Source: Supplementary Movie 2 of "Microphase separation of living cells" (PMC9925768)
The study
The authors grow Dictyostelium discoideum amoebae (axenic AX2 strain) on the bottom of a dish under a still, millimetre-scale film of liquid nutrient medium (HL5, 22 °C) for several days, and film how the cells arrange themselves in space. They also vary the medium height and the oxygen in the atmosphere, and model the process.

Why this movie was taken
It is a higher-magnification, one-hour view of one cell aggregate and its surroundings, 2.5 days after aggregates had formed in the culture. It is a single panel of transmitted light, with no fluorescent marker, so grey levels only show cell outlines and focus. According to the methods it was taken on a Leica SP5 microscope with a 10X objective. No drug treatment is mentioned. There is one focal plane; its exact height, the medium height and the oxygen level are not clear from the text available. Scale bar 50 µm. The printed clock reads 00:00 in both the first and last frames, probably because it wraps at one hour; 181 frames would then be about 20 s apart (inferred).

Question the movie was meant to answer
How do the aggregate as a whole, the cells in it and the cells around it behave over one hour?

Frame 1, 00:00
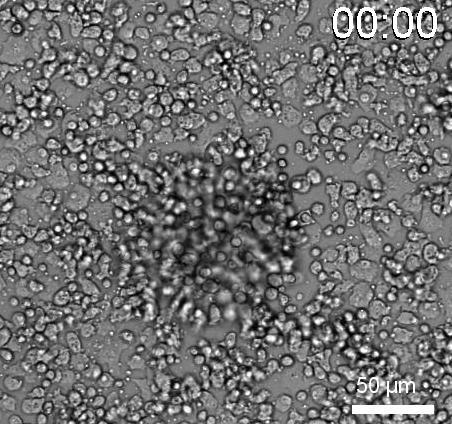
Dictyostelium amoebae in HL5 normally live as single cells: they feed by macropinocytosis, crawl with actin-driven pseudopods and divide. Their best-known aggregation is a response to starvation, driven by cAMP relay and chemotaxis. Here they have aggregated in nutrient medium, so that programme cannot be assumed. In a still liquid layer, oxygen reaches the bottom only by diffusion while dense cells respire it, so local oxygen is a plausible influence on motility, adhesion and growth, though this frame cannot measure it. The hour of filming asks whether the aggregate is a fixed clump or a moving population that holds its shape while its cells rearrange and perhaps exchange with those outside.

At this point the cells form two coexisting populations. The aggregate, about 110 µm across, is a multilayered mound: sharp round cells overlie or underlie blurred ones, so cells are stacked above and below the focal plane. Around it, cells lie mostly in a thin, crowded layer on the substrate, some round and about 8 µm wide, others flattened and spread, with bare patches and small clusters between them. The aggregate's edge is ragged, abrupt beside the bare substrate on one flank and merging into crowded cells elsewhere, with no obvious inward streams. A single frame cannot show whether cells are joining or leaving.

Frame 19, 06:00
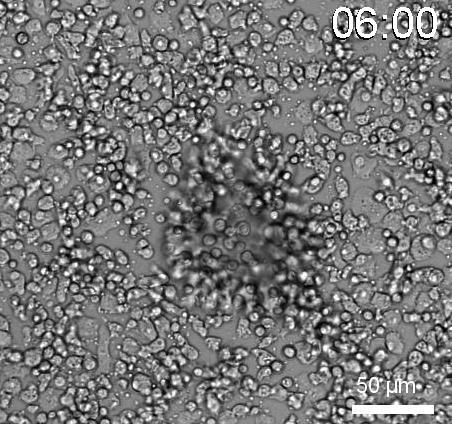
The aggregate is migrating as a cohesive group while its cells rearrange, so it is not a fixed clump. It shifts onto the flank that was mostly bare at the start: its front advances roughly 15 µm over that ground, while the opposite edge retreats almost 30 µm, mostly after the first two minutes, leaving the mound narrower along its path. Many nearby landmark cells barely move, which argues against stage drift or bulk flow.

Behind the retreating edge, round and spread cells lie in focus on newly exposed substrate. Some were probably shed by the mound or uncovered as it passed, since individual cells cannot be followed reliably through it. At the front, the mound reaches cells that lay just outside it and may be incorporating them. Inside, the pattern of sharp and blurred cells changes every minute.

Net movement probably comes from biased crawling plus cell–cell adhesion. Dictyostelium can crawl toward higher oxygen, a possible bias here, but no gradient is visible.

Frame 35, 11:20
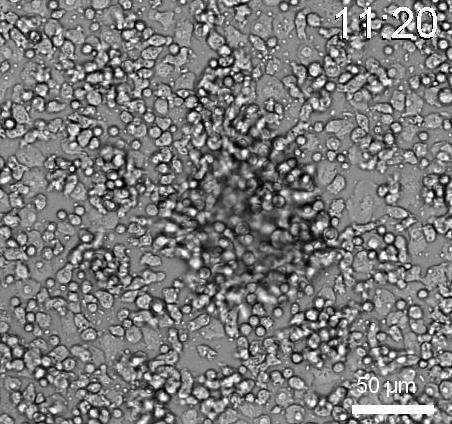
The mound now extends in a new direction while its cells rearrange, so the early shift was not the start of steady one-way migration. Its dense top border advances roughly 20-25 µm toward the crowd beyond and becomes a tapered lobe joined to that crowd by a column of cells, while much of the remaining border moves only a few micrometres. The mound stays about 100 µm across. Cells crawling out of the mound, cells joining from the crowd, or both could build the lobe.

At the rim, many cells become elongated and point along the mound's radius, first on one side and then on others. These are probably polarised cells crawling into or out of the mound, but their direction cannot be read reliably. Inside, neighbours and focal depth keep changing, yet one large round cell, about 12 µm wide, appears to stay near the same spot, so movement is not uniform.

On one lower corner, a dense group that had adjoined the mound now lies apart as a satellite, with sparser ground between; the mound's edge may simply have withdrawn. Other small clusters nearby look more compact. A roughly constant size despite this activity suggests balanced gain and loss, though neither flux is measured.

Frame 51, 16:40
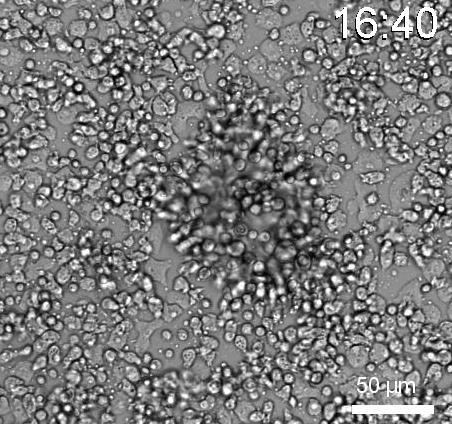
The mound keeps its overall position while its edge repeatedly advances and retreats, so it behaves as a loosely cohesive, living boundary. On the flank with a bare notch, elongated cells spread over the substrate within about a minute and fill it by 13:00. From about 15:00 the dense edge withdraws again, leaving wider bare ground with very thin, flattened cells. Most likely, adhesive cells crawl out and then return or disperse, though individual cells cannot be followed.

The separation of the satellite proves temporary: cells refill the gap, and by now the group is again continuous with the mound. On the opposite side, the cell column once joining the mound to the crowd narrows to a tip, then is isolated by bare ground. Connections are therefore made and lost at different places.

Inside, rounded cells appear sharply through a less opaque centre. Stacking may have thinned there, but cells moving through focus could look the same. No lasting direction of migration emerges.

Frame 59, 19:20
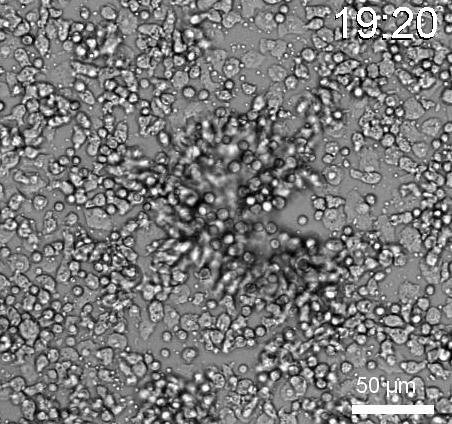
The mound's boundary remodels on opposite sides at once, and its cells begin to part into two lobes. On the flank away from the old notch, cells pull back between 18:00 and 18:20, opening a cleft that by 19:20 reaches about 30 µm inward and exposes substrate with one round cell on it. The lobes stay joined beyond its tip, so this is a partial split. The dark, blurred rim on the lower side suggests cells still piled up there. Probably cell–cell adhesion holds each lobe together while their cells crawl apart; cells dispersing from the gap is an alternative.

Meanwhile, elongated, radially aligned cells refill the older notch, and the narrow tip facing the crowd withdraws. These opposing moves fit local rearrangement better than drift or uniform contraction.

Several round cells, including one near the centre and a cluster beside the cleft, barely move while blurred neighbours change. They may be less motile cells near the substrate, beneath a more mobile layer.

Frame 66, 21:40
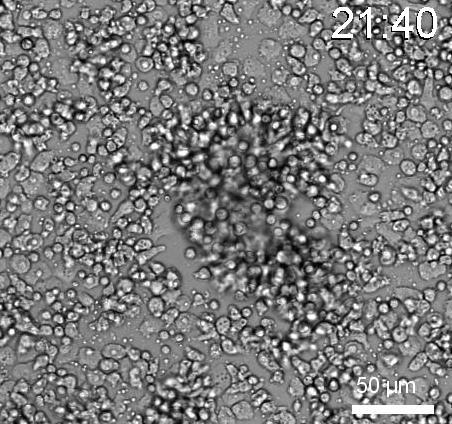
The split does not go through: the mound keeps its lobes joined and instead pulls its edge back on the old-notch side, while the cleft opposite narrows and becomes partly enclosed by cells. The radially aligned cells that had just refilled the notch are lost from 20:00 onward, and by 21:20 that flank has receded roughly 20 µm to a clean, rounded border. This pace is compatible with fast amoeboid crawling, perhaps aided by release of adhesive tension.

One irregular cell with a pointed protrusion stays in place as the edge passes it and ends up on bare substrate, so the dense, probably upper cells withdraw from attached ones rather than the whole field drifting. On the crowd side of the gap, a tapered cell points toward the mound; it could be extending a pseudopod or have been stretched as contact broke.

Meanwhile, the upper lobe stays fringed by radially elongated cells. Notch filling and withdrawal have now recurred, supporting a fluctuating boundary without showing a regular rhythm.

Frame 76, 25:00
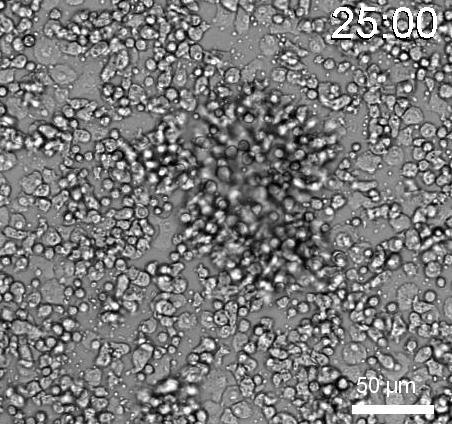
The mound repairs its partial split and becomes a single, rounder mass, so cohesion outlasts the local loss of contact. Elongated cells bridge the enclosed cleft by 22:20, blurred cells cover most of it by 22:40, and it is no longer recognisable at 23:20. Cells probably crawled in from both lobes and re-adhered, though cells spilling over from above would look similar.

Meanwhile the trailing crowd at the lower end thins, leaving a more compact border there. The upper lobe's flank on the old-notch side loosens instead: from 23:20 bare ground opens behind a dense group, which by 25:00 is set partly apart but still touches the mound, much like the earlier satellite.

Around 24:00 the rim opposite the old notch is strikingly radial, with many elongated cells side by side. Their alignment suggests shared polarity, perhaps from an outward–inward cue such as oxygen or from contact guidance, but net direction remains unreadable. The pointed cell stays on the substrate as thin, spread cells occupy the bare notch, supporting a more mobile overlying layer.

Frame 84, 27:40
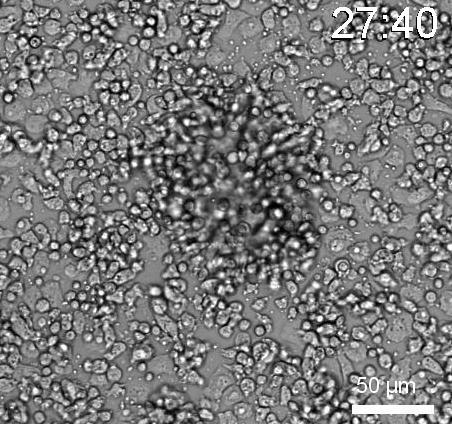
The mound takes back the dense group that had been parting from it, so cohesion again outlasts a local separation. The gap behind the group is still open at 25:20, narrows around 26:00 and is largely bridged by 26:40; by 27:40 the group forms part of the mound's flank. Cells also fill the upper part of the old notch, moving the border there about 10 µm outward, while the opposite border draws back by a similar amount. Unlike the early shift, this looks like another local exchange of edges, with no sustained migration yet.

Radial order recurs, but only in parts of the rim. From about 26:20 elongated cells line stretches of the lower rim, and by 27:40 a set of parallel cells runs through the upper flank opposite the notch, while much of the remaining rim is not radially ordered and the centre keeps mostly rounded cells. Such local polarity suggests local cues, such as contacts between crawling neighbours or crowding, more readily than one steady gradient acting on the whole edge, though an uneven chemical cue could do the same. Whether the aligned cells move inward or outward remains unclear.

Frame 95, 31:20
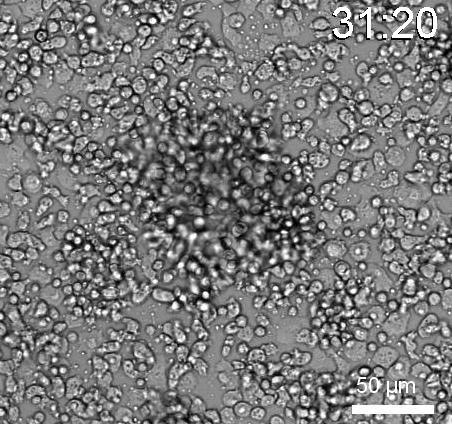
The mound shifts again, by roughly 10-15 µm toward the lower rim and the old-notch side, so this is more than the exchange of edges I described last time. Cells progressively fill the remaining bare notch from about 28:20 to 30:40 and join the mound to the crowd beyond. On the opposite upper flank, dense cells withdraw by up to 20 µm, clearest from about 30:00, and leave bare substrate with scattered round and spread cells.

One large round cell with ringed contents stays within a few micrometres of its place throughout, while surrounding blurred cells change. This rules out drift and strengthens the idea of a mobile population moving past settled, probably substrate-bound cells.

The parallel cells in the upper flank lose their order by 28:20, and by 30:00 elongated cells mark the lower rim. Such rapid turnover suggests transient polarity, perhaps from contacts between crawling cells; a steady oxygen gradient alone would not easily explain it.

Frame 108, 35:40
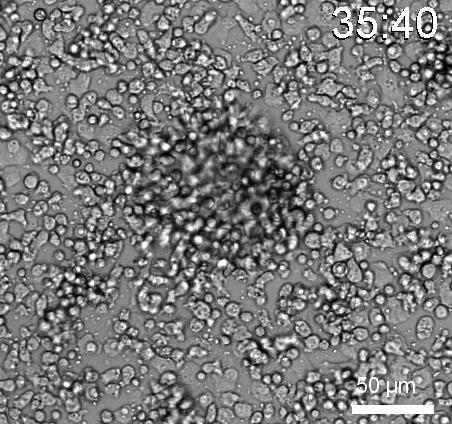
The mound's cells polarise together, then largely lose that order, while the mound itself stays in place. Elongated cells appear first along the upper flank at 32:00 and the lower rim at 32:40. By 34:20-35:00 radial rows line much of the periphery and reach far inward, weakening my contrast between a polarised edge and a rounded core. By 35:40 most rows have broken up into rounder or blurred cells. A shared, transient radial cue, such as a brief chemoattractant signal, could coordinate this, as could cell contacts; neither is shown, and inward and outward crawling remain indistinguishable.

The edge also remodels. Dense cells draw back roughly 15-20 µm from the lower rim, leaving looser cells on the substrate, while the upper flank that had withdrawn regains about 10 µm. Its dark, blurred border suggests cells stacked above the focal plane. The dense group beyond the lower old-notch side condenses into a smaller cluster, probably through local adhesion. A large ringed cell outside the mound hardly moves, arguing against drift.

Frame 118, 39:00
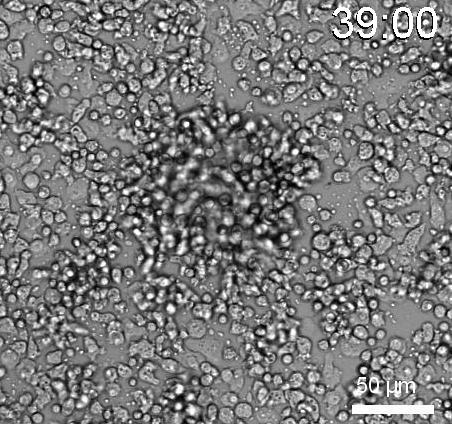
The mound's cells go through a further bout of shared polarity while the group stays put and about the same size. From about 36:40 elongated cells line the lower rim and upper flank radially, and they remain side by side on much of the rim until about 38:20, so the order lasts close to two minutes. It is mostly lost by 39:00. The core stays largely rounded, so the edge-core contrast I weakened last time returns. About three to four minutes separate this bout from the previous one. In starving *Dictyostelium*, cAMP waves come about every eight minutes at first and every two to three minutes late in aggregation (PMC6478855), so the timing does not exclude a chemical signal. Transient contacts or local crowding could also do it, and no regular rhythm is established.

The radial cells probably crawl outward as the lower rim regains ground by 38:00, but by 39:00 this fringe is looser again. Meanwhile, bare substrate widens between the mound's top and the crowd beyond, and a small lobe bulges about 10 µm from the flank opposite the old notch. In the last frame, some blurred central cells lie in arcs, hinting at tangential movement, though one frame cannot establish rotation.

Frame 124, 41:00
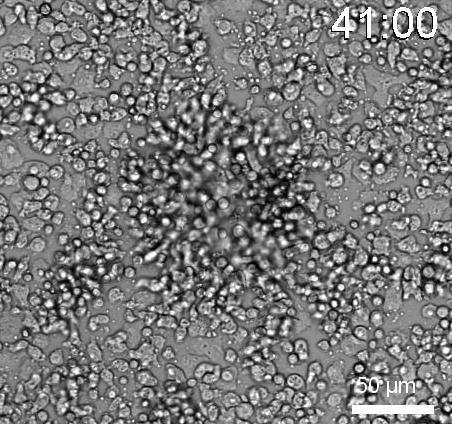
The mound regains shared radial polarity while staying in place and rebuilding its lower connection. The arcs seen at 39:00 have gone by 39:40, when streaks on the old-notch side already point toward the centre, so my hint of tangential movement gains no support. Elongated cells then line the upper flank from about 40:00, and by 40:40-41:00 much of the periphery is radial, although the darkest, most crowded flank stays disordered.

Near the centre, a pair of round cells and a larger ringed cell below them keep their places within a few micrometres from 39:40 onward while blurred neighbours change. This again fits settled cells beneath or among a mobile population.

Along the lower rim, cells close much of the gap to the loose group beyond by 40:00, forming a more continuous fringe. Outward crawling, inward joining or both could do this. The small lobe opposite the old notch loses its distinct outline. The recurring order suggests a repeated shared cue or contact alignment, still without a clear period.

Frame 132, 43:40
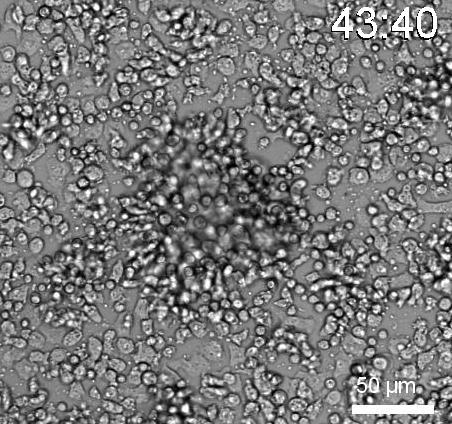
The mound parts again locally: its cells draw away from a spot inside the upper flank opposite the old notch, exposing bare substrate. The opening is a small enclosed gap by 42:40, then widens to about 30 µm by 43:40, with one round cell left on it and an arc of cells cut off on its outer side. Because it starts among dense cells, contacts probably failed internally rather than the rim simply retreating. The gap is almost free of blur, so the overlying cells have left too. Crawling in different directions, with adhesion holding each side together, could explain this, as could dispersal; it resembles the earlier cleft, but closure is not yet seen.

The top border also separates from the crowd by a sparsely occupied strip. Radial cells fade on the upper flank after 42:20 but persist on the old-notch side, so polarity is regional. The central pair of round cells stays within a few micrometres, again arguing against drift.

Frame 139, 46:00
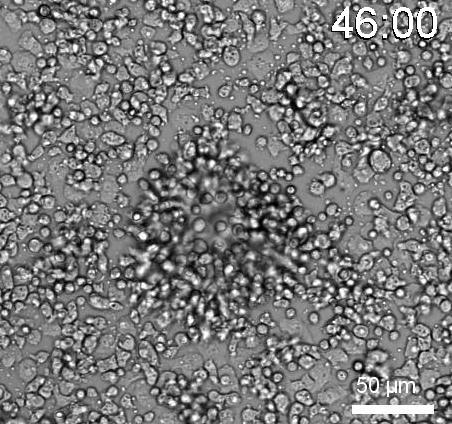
The mound does not close its latest opening. It turns the gap into part of its outer boundary and becomes more compact and more clearly separated from the crowd. The arc of cut-off cells stays with the outer crowd, where a denser, darker cluster condenses by 45:20, so this split, unlike the earlier ones, has so far left cells outside. Bare strips now run along the top and the upper flank and, from 44:20, along much of the old-notch side. The top edge draws back about 10 µm while the lower rim advances by a similar amount, a modest shift that probably combines cohesive withdrawal with outward crawling.

Inside, the overlying cells thin over the centre, exposing the round pair and several larger cells that barely move from 44:00 onward, within a ring of densely stacked, changing cells. This strengthens the case for settled basal cells beneath a mobile layer. Low oxygen alone is an unlikely reason for their slowness, because *Dictyostelium* cells become more active in hypoxia (PMC8378850); stronger attachment to the substrate is a better guess. Radial order fades on the old-notch side by 44:20 and reappears patchily along the lower rim.

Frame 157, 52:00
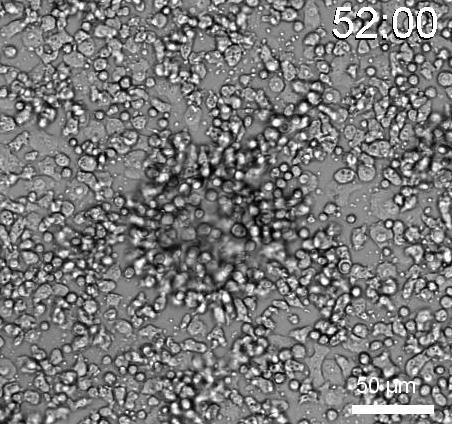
The mound's cells go through repeated broad bouts of radial polarity, then the mound reconnects with the crowd. Elongated cells spread around much of the periphery by 48:00-48:40, become patchier around 49:20-49:40, and form strong rows again along the top and the old-notch side from about 50:00 to 50:40. After a lapse at 51:00 the rows reappear on the lower old-notch flank at 51:20-51:40 and begin to weaken by 52:00. Gaps of only one to two minutes within one cluster of bouts would be fast for cAMP waves, so contact alignment that breaks and re-forms is at least as plausible as a shared radial cue; whether the cells head inward or outward is unresolved.

From about 51:00, cells bridge the strip between the upper flank and the outer cluster, forming a continuous arm by 52:00. The old-notch side also fills with cells, while the lower rim draws back roughly 10 µm, mostly after 50:00. Attachment outside the mound thus looks reversible, probably through crawling and renewed adhesion, though no individual's transfer is traced.

The central round pair stays within about 5 µm until about 49:20, even while its neighbours polarise, but cannot be recognised from 50:00. A larger cell nearby keeps its place to within about 2 µm from 48:20 to 52:00. Settled cells therefore persist, though not all of them can be followed.

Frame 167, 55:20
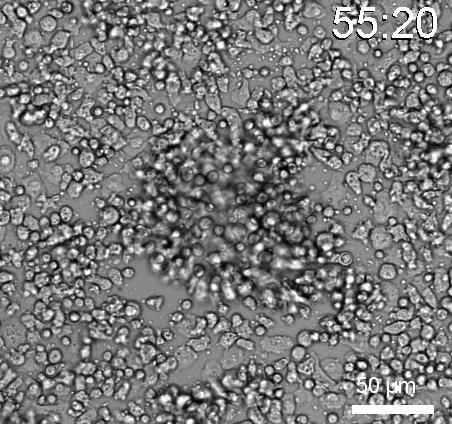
The mound loses radial order over most of its rim, keeps it on one flank, and then withdraws that flank. Elongated cells stay in conspicuous rows on the lower flank diagonally opposite the new arm at 52:40-53:40, while the top and the arm side no longer show it, so this is regional polarity rather than another shared bout. From 54:20 the same lower flank pulls back, leaving about 20 µm of nearly bare substrate by 55:20. That order is compatible with polarised cells crawling inward, but dispersal outward is not excluded.

Meanwhile, the arm thickens into part of the mound, supporting reversible attachment. Below it a bare bay opens, while blurred, probably stacked cells spread along the lower rim toward a neighbouring dense group. The mound is thus redistributing its cells and becoming less round, rather than dissolving.

Near the centre, three round cells keep their arrangement within a few micrometres from 52:40 onward, as the overlying cells thin around 54:20 and then cover more again. Settled cells under a mobile layer remain the best reading.

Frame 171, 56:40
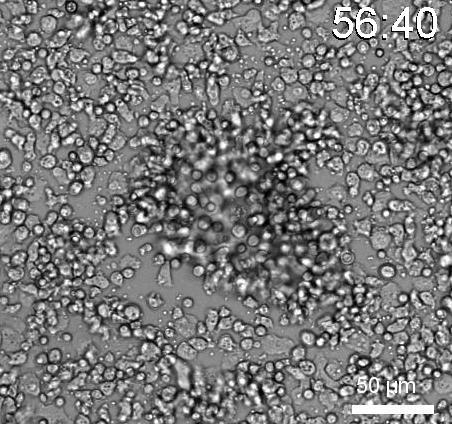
The mound keeps withdrawing on its lower flank while adding cells elsewhere, so it is again redistributing, not dissolving. Between 56:00 and 56:20 the dense border draws back about another 10 µm and leaves several round cells on the substrate. Among them a fan-shaped cell appears, its narrow end at the mound and its broad edge lengthening outward by 56:40. It is probably spreading a broad actin-rich lamella, although a tethered cell stretched by the retreating mass could look similar. Meanwhile cells fill part of the bay below the former arm, and the old-notch side bulges outward.

Over the centre, blurred cells thin and more round cells come into focus. Several hold their positions within a few micrometres, but one above the pair shifts by about 5 µm, so "settled" means slow, not fixed. Elongated cells briefly line the arm flank at 56:00-56:20, another short bout of regional polarity. Outside, a small dense cluster beyond the upper old-notch side loosens, suggesting that small clusters are also reversible.

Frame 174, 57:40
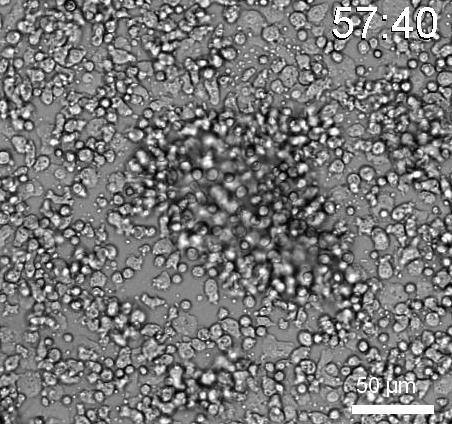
The mound's lower flank now gives up cells to the substrate as its dense, stacked part draws back by up to about 10 µm. The fan-shaped cell keeps its broad outer edge in place or slightly advanced, while its narrow end loses the mound by 57:20 and shortens by 57:40. That favours an attached lamella with a retracting tail over a cell merely stretched by the retreat. Beside it, a granular rim cell spreads at 57:00, and its outer edge then reaches about 5 µm farther from the mound. Two more flattened cells occupy the vacated strip by 57:40. Together these give the clearest evidence so far of individual cells leaving, though the latter two could simply have been uncovered.

Elsewhere, blurred cells spread along the lower rim away from this flank, reaching the ringed cell outside by 57:40, so loss and local gain continue together. Over the centre, the mobile layer covers more again, while three neighbouring round cells stay within about 2 µm.

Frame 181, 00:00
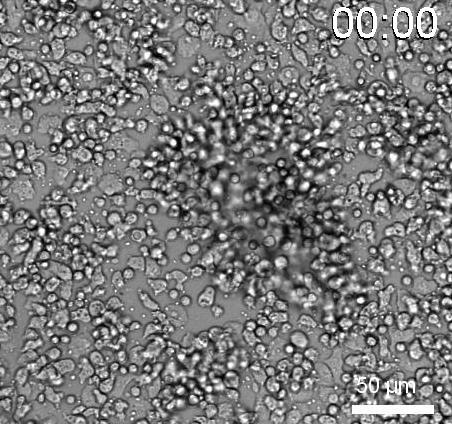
The mound ends the hour still cohesive but still remodelling. The old-notch flank, which had bulged outward, now gives up ground: after a bout of radial polarity at the top and on the opposite flank at 58:00-58:40, its dense border draws in by roughly 10-25 µm, leaving scattered round and spread cells. Beside it, one cell stretches to about 25 µm, then shortens and lies on bare substrate by 59:20. It probably crawled along or off the rim, then retracted its tail.

Elsewhere, cells extend the top border by about 10 µm, and the cluster beyond the vacated lower flank spreads about 15 µm toward the mound. Of the three central round cells, one stays within about 4 µm; the other two can no longer be identified, either covered or moved, so "settled" may be temporary.

Overall, the aggregate behaves as a cohesive, fluid-like population with a reversible edge. Individual exchange is likely, but its balance and cue, oxygen included, remain unmeasured.

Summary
The aggregate is a multilayered, cohesive but fluid-like mound of crawling *Dictyostelium*, surrounded by a crowded layer of substrate-attached cells. It stays roughly 100 µm across while its edge keeps remodelling. It shifts onto bare ground by 06:00, extends its top by 20-25 µm by 11:20 and moves toward the lower, old-notch side near 31:20; none of these moves continues, so it wanders by tens of micrometres. Cells part locally and rejoin: a cleft opens by 19:20 and heals by 23:20, a dense group separates at 25:00 and rejoins by 27:40, and a gap at 43:40 leaves cells outside that are bridged back by 52:00. Rim cells repeatedly align along the mound's radius, widely at 34:20-35:00, 36:40-38:20, 39:40-41:00, 48:00-48:40 and 50:00-51:40, and on one flank only at 24:00 and 53:00, then lose that order. Some round central cells barely move for minutes beneath or among changing neighbours. Late on, the lower flank withdraws, leaving spread cells behind (55:20-57:40). Pseudopod-driven crawling with reversible adhesion probably explains this. Oxygen could bias it, but is not measured here.

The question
Partly answered. The movie clearly shows that the aggregate persists as a whole, wandering and changing shape (compare the first frame, 21:40, 35:40, 52:00 and the last), while its cells rearrange within minutes. It also shows surrounding cells to be active: they fill and vacate bare ground, bridge to the mound (51:00-52:00) and form small clusters that condense or loosen (35:40, 56:40). Exchange is likely, best supported at 56:20-57:40, when a fan-shaped cell loses contact with the mound. Rates of joining and leaving, and whether they balance, remain unknown, because unlabelled cells cannot be followed through the stack. The cause of cohesion is not shown here, but in a companion movie of the same study aggregates disperse within about ten minutes of adding EDTA, which points to calcium-dependent cell-cell adhesion.

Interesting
First, radial alignment comes and goes, at irregular intervals with no detectable period. It could reflect a shared chemical cue, or contact alignment between crawling cells. cAMP waves in late aggregates of starving cells recur every two to three minutes (PMC6478855), so timing alone does not decide. The bouts are well supported; their cause and direction are not. A cAMP reporter, adenylyl-cyclase-null cells and oxygen changes would separate these.

Second, slow round cells lie beneath or among a mobile population. They could be dividing or simply strongly attached; oxygen shortage alone fits poorly, since hypoxia makes these cells more active (PMC8378850). Slowness over minutes is fairly certain, their basal position probable and a stable class doubtful, since several could not be followed for long. Sparse labelling with confocal depth imaging, a division marker and an oxygen-sensing substrate would test this.

Third, local splits heal and separated groups can rejoin, suggesting tissue-like cohesion with weak, renewable contacts. The healing is clear, and the EDTA movie supports a role for adhesion. A second companion movie shows aggregates shrinking and breaking up when atmospheric oxygen falls to 10%, then regrowing at 21%, so oxygen affects how large a mound can be, though not necessarily these minute-scale moves. Adhesion mutants, and mixed, differently labelled cells to measure exchange, would test it.

